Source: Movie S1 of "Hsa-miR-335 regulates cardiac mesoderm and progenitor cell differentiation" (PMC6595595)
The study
The authors take the human embryonic stem cell line RH5 through a stepwise protocol in a dish, using growth factors (activin A, BMP4, FGF2), retinoic acid and a WNT inhibitor (IWP2), intended to produce heart muscle cells. They then raise or lower miR-335-3p and miR-335-5p and test the effect on stage markers and on WNT and TGFβ signalling.

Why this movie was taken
It is part of the basic characterisation of the protocol, cited for the final stage (day 12), apparently in cells without miR-335 manipulation. It appears to be a transmitted-light view of a living cell layer, in a single panel, with no fluorescent marker described. The frame interval, real duration and playback speed are not given. The printed bar reads "100 pixel", so physical scale is unknown. The first and last frames do not show the same view; whether the field was moved or changed is not stated.

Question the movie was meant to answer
What, if any, spontaneous activity do the cells show at the end of the protocol, and where and with what timing?

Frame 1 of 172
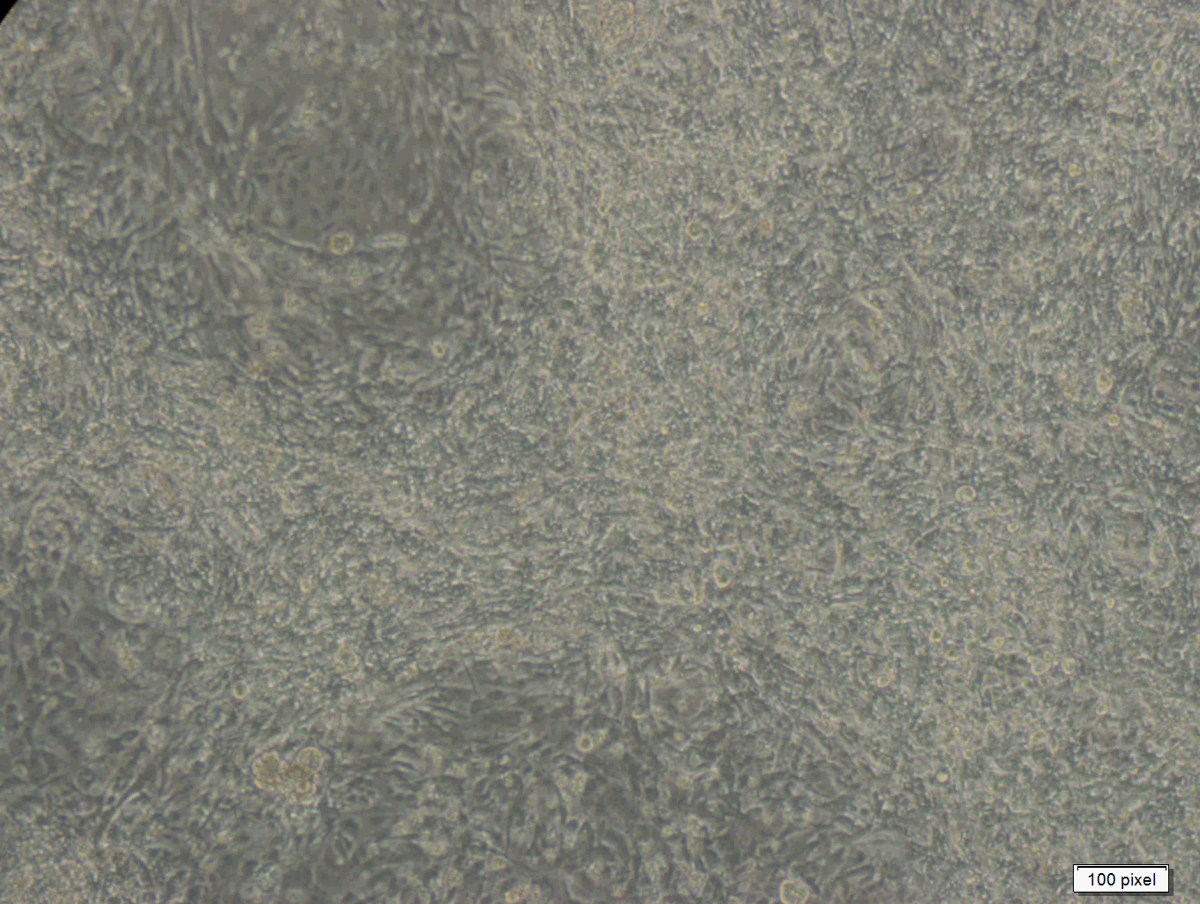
Human embryonic stem cells carried through this twelve-day protocol should have passed from pluripotency to mesoderm under activin A, BMP4 and FGF2, then toward a cardiac fate as IWP2 blocked WNT secretion. By this stage they have built a confluent, uneven tissue. Densely packed, probably multilayered cells form broad ridges that surround thinner patches, where flatter, spread cells can be made out, and elongated cells align in streams along the borders of these patches. Such unevenness suggests a mixed population, since directed differentiation commonly yields stromal or other non-muscle cells beside cardiomyocytes, but shape alone cannot identify either here. The scattered round, refractile cells and one small cluster are probably dying or loosely attached.

In working heart muscle, spontaneous depolarisation opens calcium channels, calcium entry triggers further release from the sarcoplasmic reticulum, and sarcomeres shorten; gap junctions pass the excitation to neighbours so that a patch beats as a unit. The movie asks whether any of this layer does so. With no label, contraction can only appear as rhythmic, reversible displacement of cells, perhaps tugging passive neighbours too. A single frame shows the architecture but neither beating nor quiescence, so the layer's contractile state is still open.

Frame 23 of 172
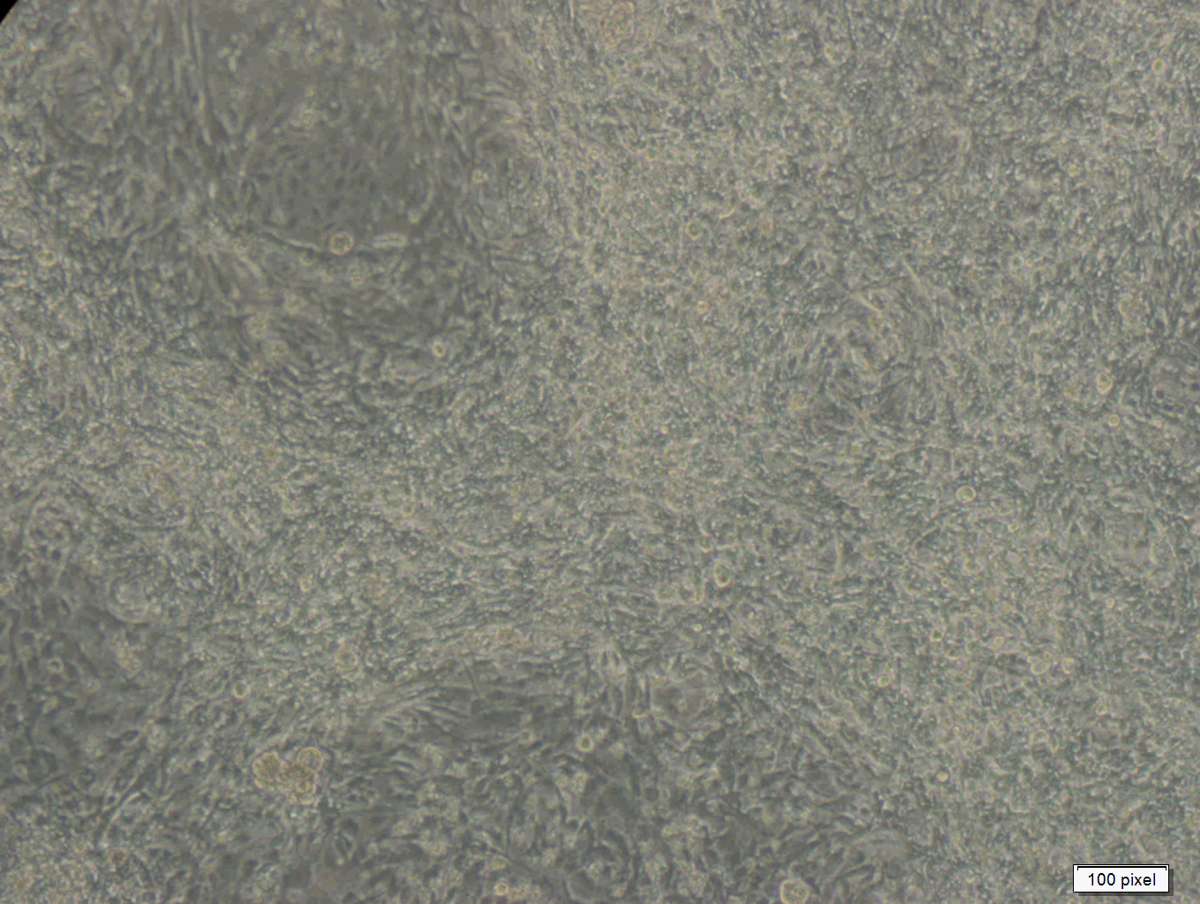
The dense tissue is beating, and over a much wider area than one small patch. It snaps inward between frames 4 and 6, lies at rest again by frames 13–16, snaps inward once more at frames 17–18, and by the current frame has recoiled most of the way. Cells across the broad ridges converge on several centres within the dense tissue, the fastest-moving ones by about a twentieth of the printed bar's length. The thinner patches and the refractile cluster barely move, so this is not stage drift, which would carry everything the same way.

Inward shortening and recoil fit coupled cardiomyocytes contracting together, probably driven by calcium release and relaxing as calcium is pumped back into the sarcoplasmic reticulum. Having several centres does not require several pacemakers: where tissue is stuck to a rigid dish, the strongest cells probably shorten while weaker neighbours are stretched (such uneven motion occurs in related human stem-cell-derived monolayers even when their electrical activity is uniform [PMC9299844]). Passive cells may be tugged too, so the moving area may exceed the muscle. The two onsets are about 12 frames apart, which hints at a rhythm, but without a frame interval no rate follows.

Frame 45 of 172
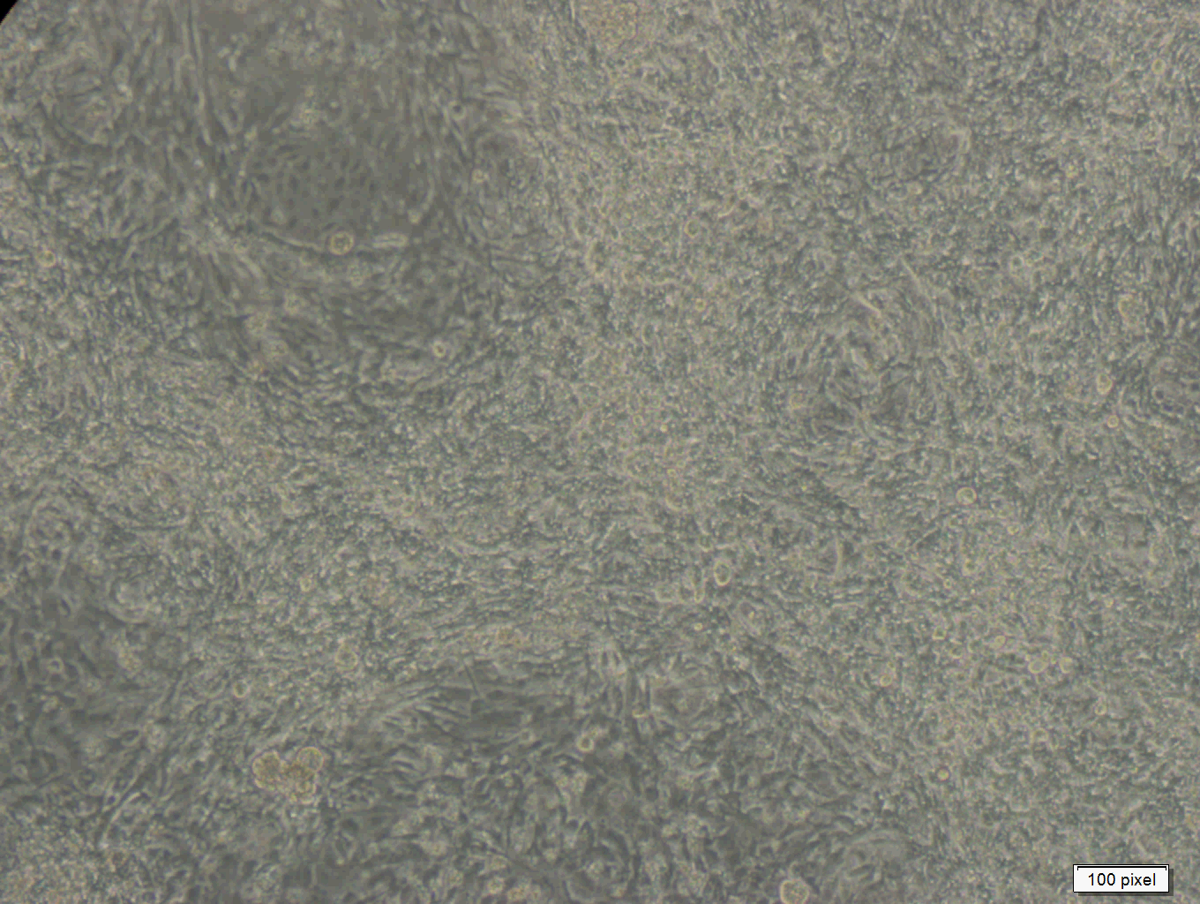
The dense tissue beats twice more, so the earlier pair of contractions is now a steady rhythm. It lies still at frames 25–28, snaps inward at frames 29–30, has recoiled about two thirds of the way by frame 34 and rests near frames 38–40. The next contraction starts at frame 41 and peaks at frames 42–43, so at the current frame the tissue is already recoiling, with a little over half of the shortening left. The pull points to the same centres with nearly the same strength each time, and the thinner patches stay put.

The four beats begin about 12 frames apart, with differences of less than a frame. Shortening takes one or two frames and recoil several more, which fits a fast calcium rise and slower clearance. The narrow strip of dense tissue between the thinner patches starts a fraction of a frame after the broad ridges in every beat, as if excitation arrives there last, though slower mechanical pull could look alike. Cardiomyocytes derived from human stem cells often pace themselves, and many have almost no inward-rectifier potassium current to hold them at rest [PMC4315032]; that may set the rhythm here. The pacemaker site is not in evidence.

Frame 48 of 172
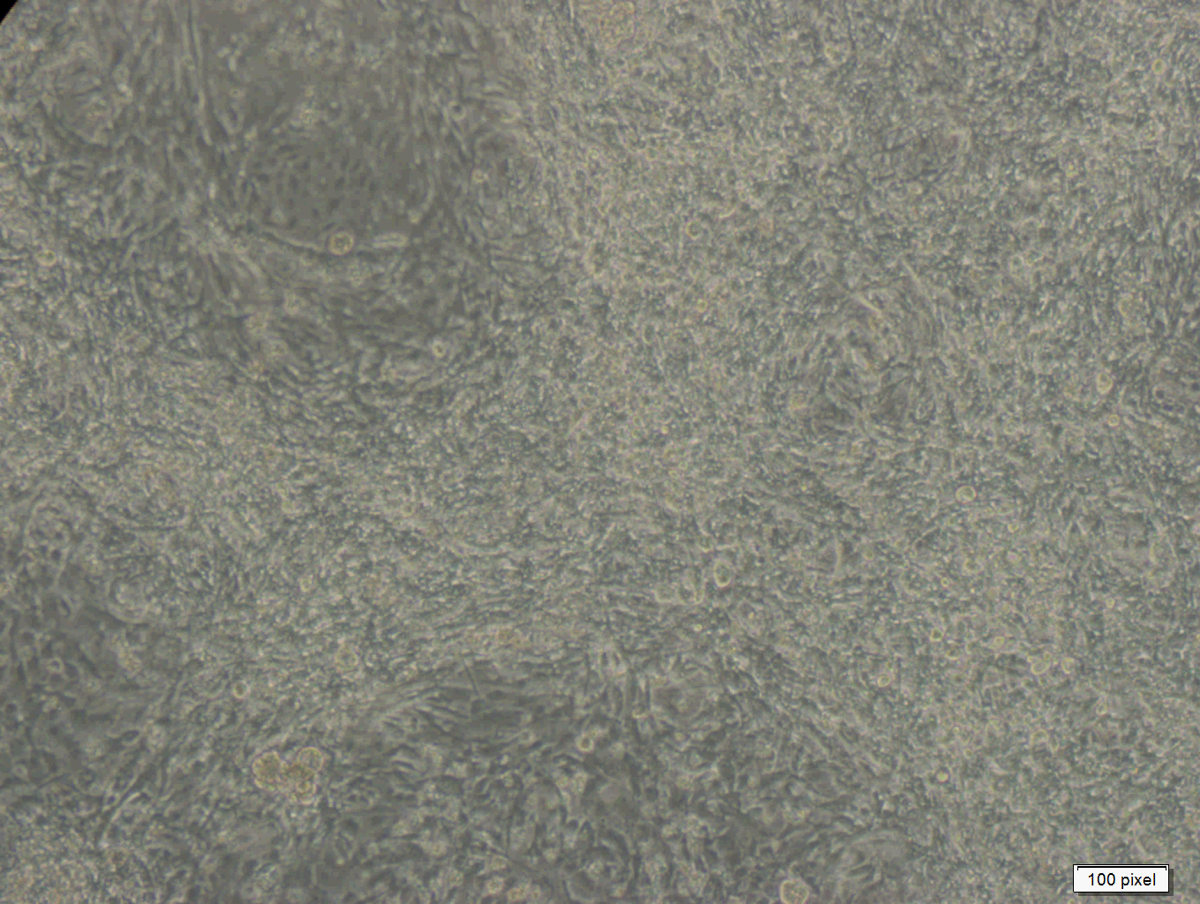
The dense tissue is still relaxing. Across its contraction centres, cells that had been drawn together ease apart from frame 45 to the current one, by less in each frame, so that roughly a seventh of the full shortening remains. The refractile cluster and the cells of the thinner patches hold still, so the stage did not move.

In cardiomyocytes, relaxation follows as SERCA returns calcium to the sarcoplasmic reticulum and the sodium-calcium exchanger exports the rest, letting cross-bridges detach; stretched neighbours and matrix probably help pull the tissue back. A recoil that slows as it nears the resting position fits both the falling calcium and a spring-like return through a viscous tissue, and movement alone cannot separate them. The earlier beats needed five or six frames from peak to near rest, so rest should follow shortly.

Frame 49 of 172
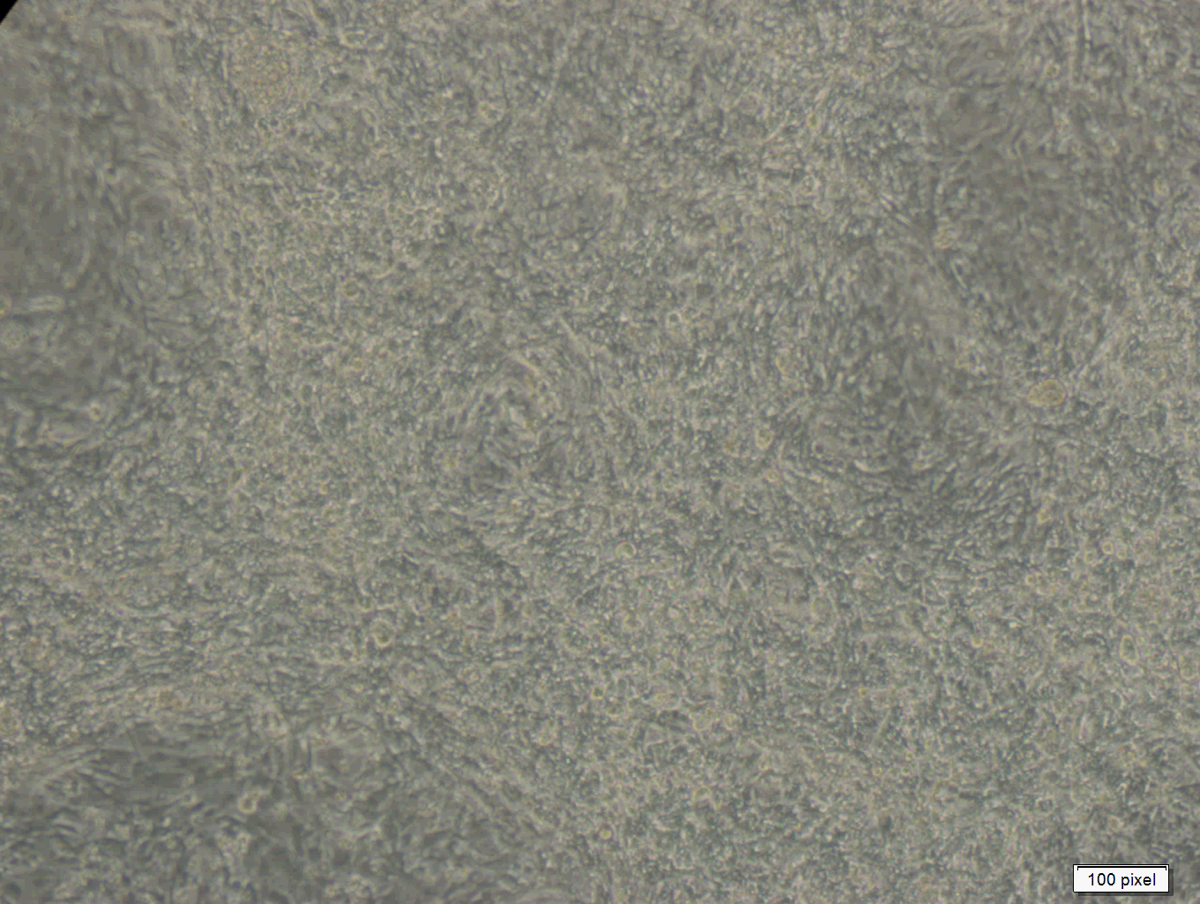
The tissue itself has not rearranged. The view has been moved to a neighbouring part of the same layer, because the round cells, the whorl of elongated cells and the edge of the thinner patch all shift together by nearly the same amount, whereas contraction draws neighbours toward each other. Spacing between recognisable loosely attached cells is almost unchanged, so no beat can be read across this step. The predicted rest remains untested here, and if recording paused during the move, beat intervals cannot be counted across it.

The newly visible tissue repeats the same mosaic: the dense sheet continues into another thinner region, bordered by curving streams of elongated cells and a compact refractile cluster. Cells in such streams probably align along tension or tissue edges, which muscle and stromal cells can both do. The continuous sheet could carry excitation through gap junctions, but whether this new tissue beats, and in step with the first patch, needs later frames.

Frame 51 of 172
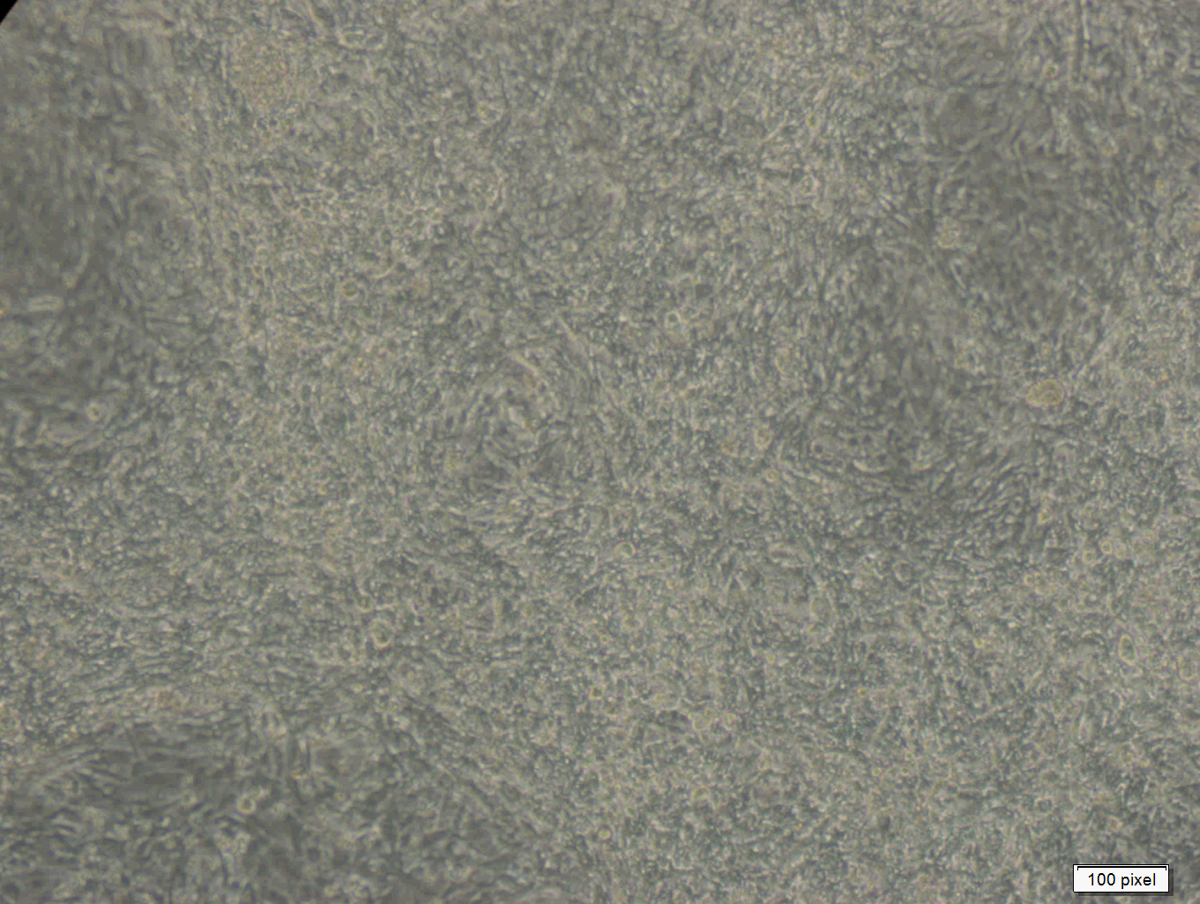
The tissue appears to be at rest over these three frames. The refractile cluster, the scattered round cells, the whorl and the elongated cells bordering the thinner region keep their positions and spacing within measurement error, with no convincing inward pull in either the dense sheet or the thinner patches. The whole layer looks slightly darker and crisper than at frame 49, which is best read as exposure or focus settling after the move, not a change in the cells.

Much of this view is dense tissue that was already beating before the move, so its stillness is best read as the quiet interval between beats, when cytosolic calcium is low, cross-bridges are mostly detached and any pacing cells would be depolarising slowly toward threshold, though no calcium or voltage is visible here. Beats have come about 12 frames apart, so the next would be due near frame 53 or 54. For the newly exposed part, three still frames cannot distinguish resting muscle from tissue that never beats.

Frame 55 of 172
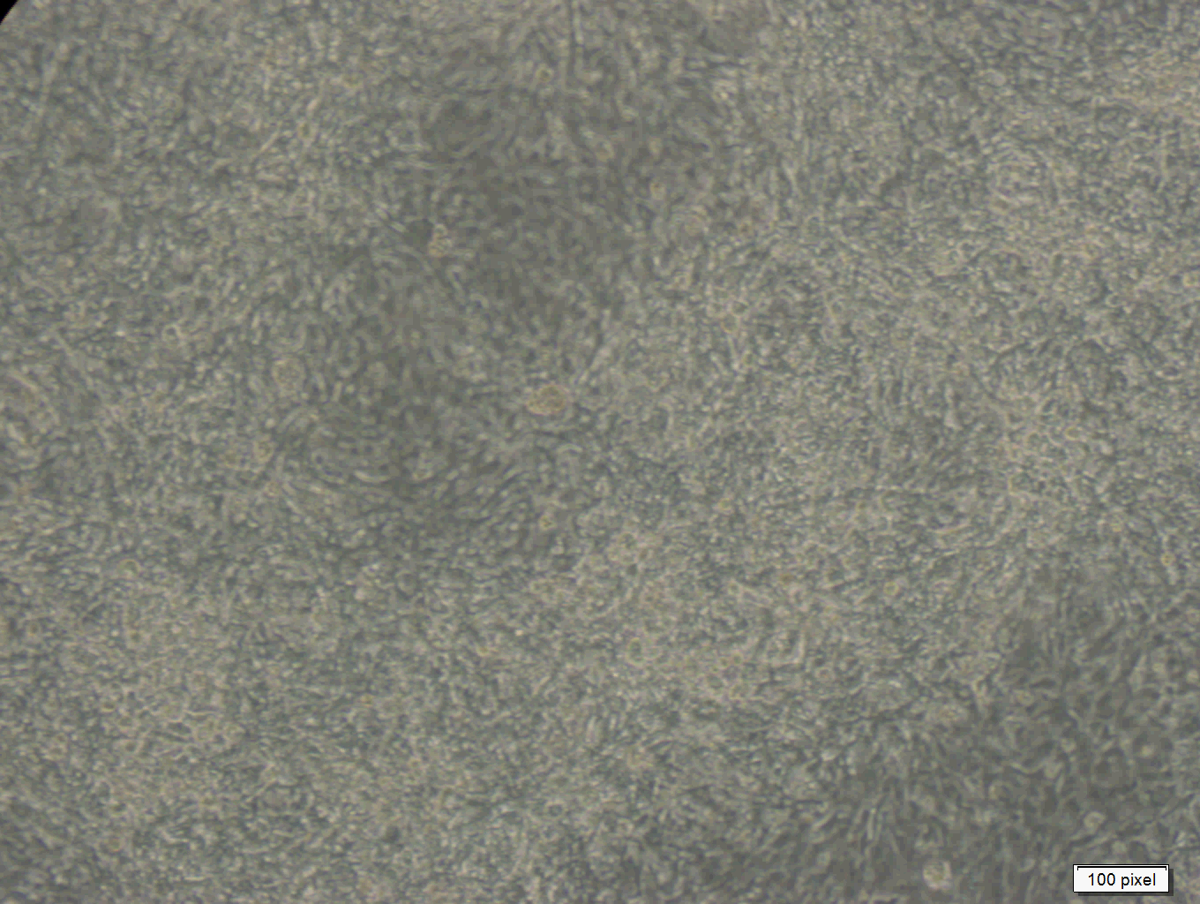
The cell layer has not contracted or rearranged in any way that can be read here. The field was moved again, carrying the compact refractile cluster, its smaller neighbour and the curved stream of elongated cells across together, with their mutual spacing nearly unchanged. The streaking midway is motion blur from that move; a beat would draw neighbours toward each other, not sweep the whole sheet one way. A beat was due near frame 53 or 54 by the earlier rhythm, and it would be hidden in exactly these smeared frames.

The newly exposed layer is again a dense, continuous sheet, giving way to another apparently thinner region where elongated, spread cells and a few round ones can be made out. This repeated pattern suggests that differentiation produced uneven tissue across the dish, probably through local differences in cell density and signalling. If coupled cardiomyocytes fill the dense tissue and are scarce in the thinner regions, beating should follow this same pattern, but that needs a view that holds still.

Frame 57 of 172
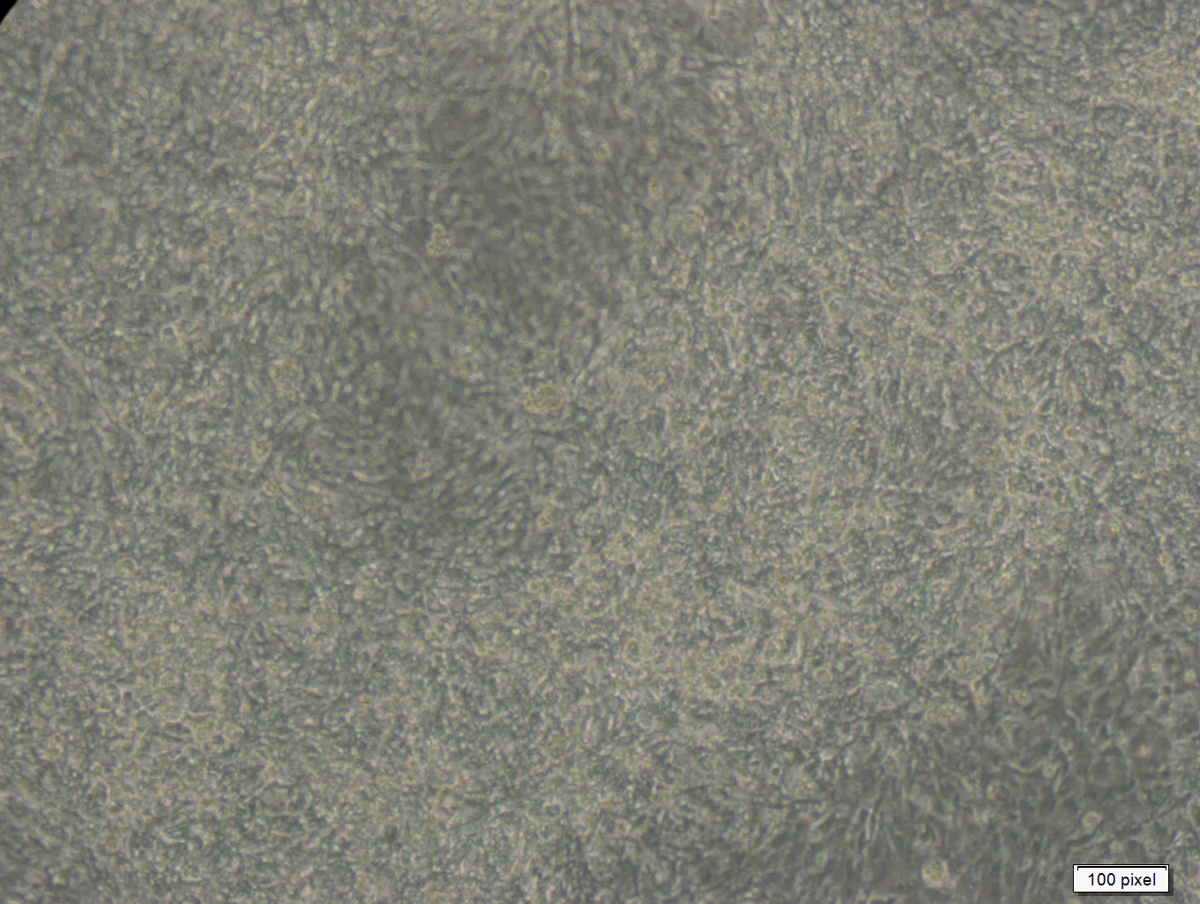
The dense tissue is relaxing from a beat. With the field settled, cells spread away from several centres in the dense tissue between frames 56 and 57, while the thinner region near the refractile cluster hardly moves; the whole field drifting would not part neighbours like this. One of these centres belongs to tissue that was already beating before the view moved, and others lie in tissue that had not been seen to move before. The contraction itself must have fallen in the smeared frames, as the 12-frame rhythm predicted.

Recoil in old and new tissue during the same frame suggests that they were activated together, probably by excitation passing through gap junctions across a continuous muscle sheet, although one recoil cannot exclude separate pacemakers that happen to coincide. Sharper focus also resolves close-packed cell outlines in the thinner region and streams of elongated cells along its border. Their near stillness beside the moving sheet suggests that they contain little contracting muscle, or are too firmly attached to be displaced.

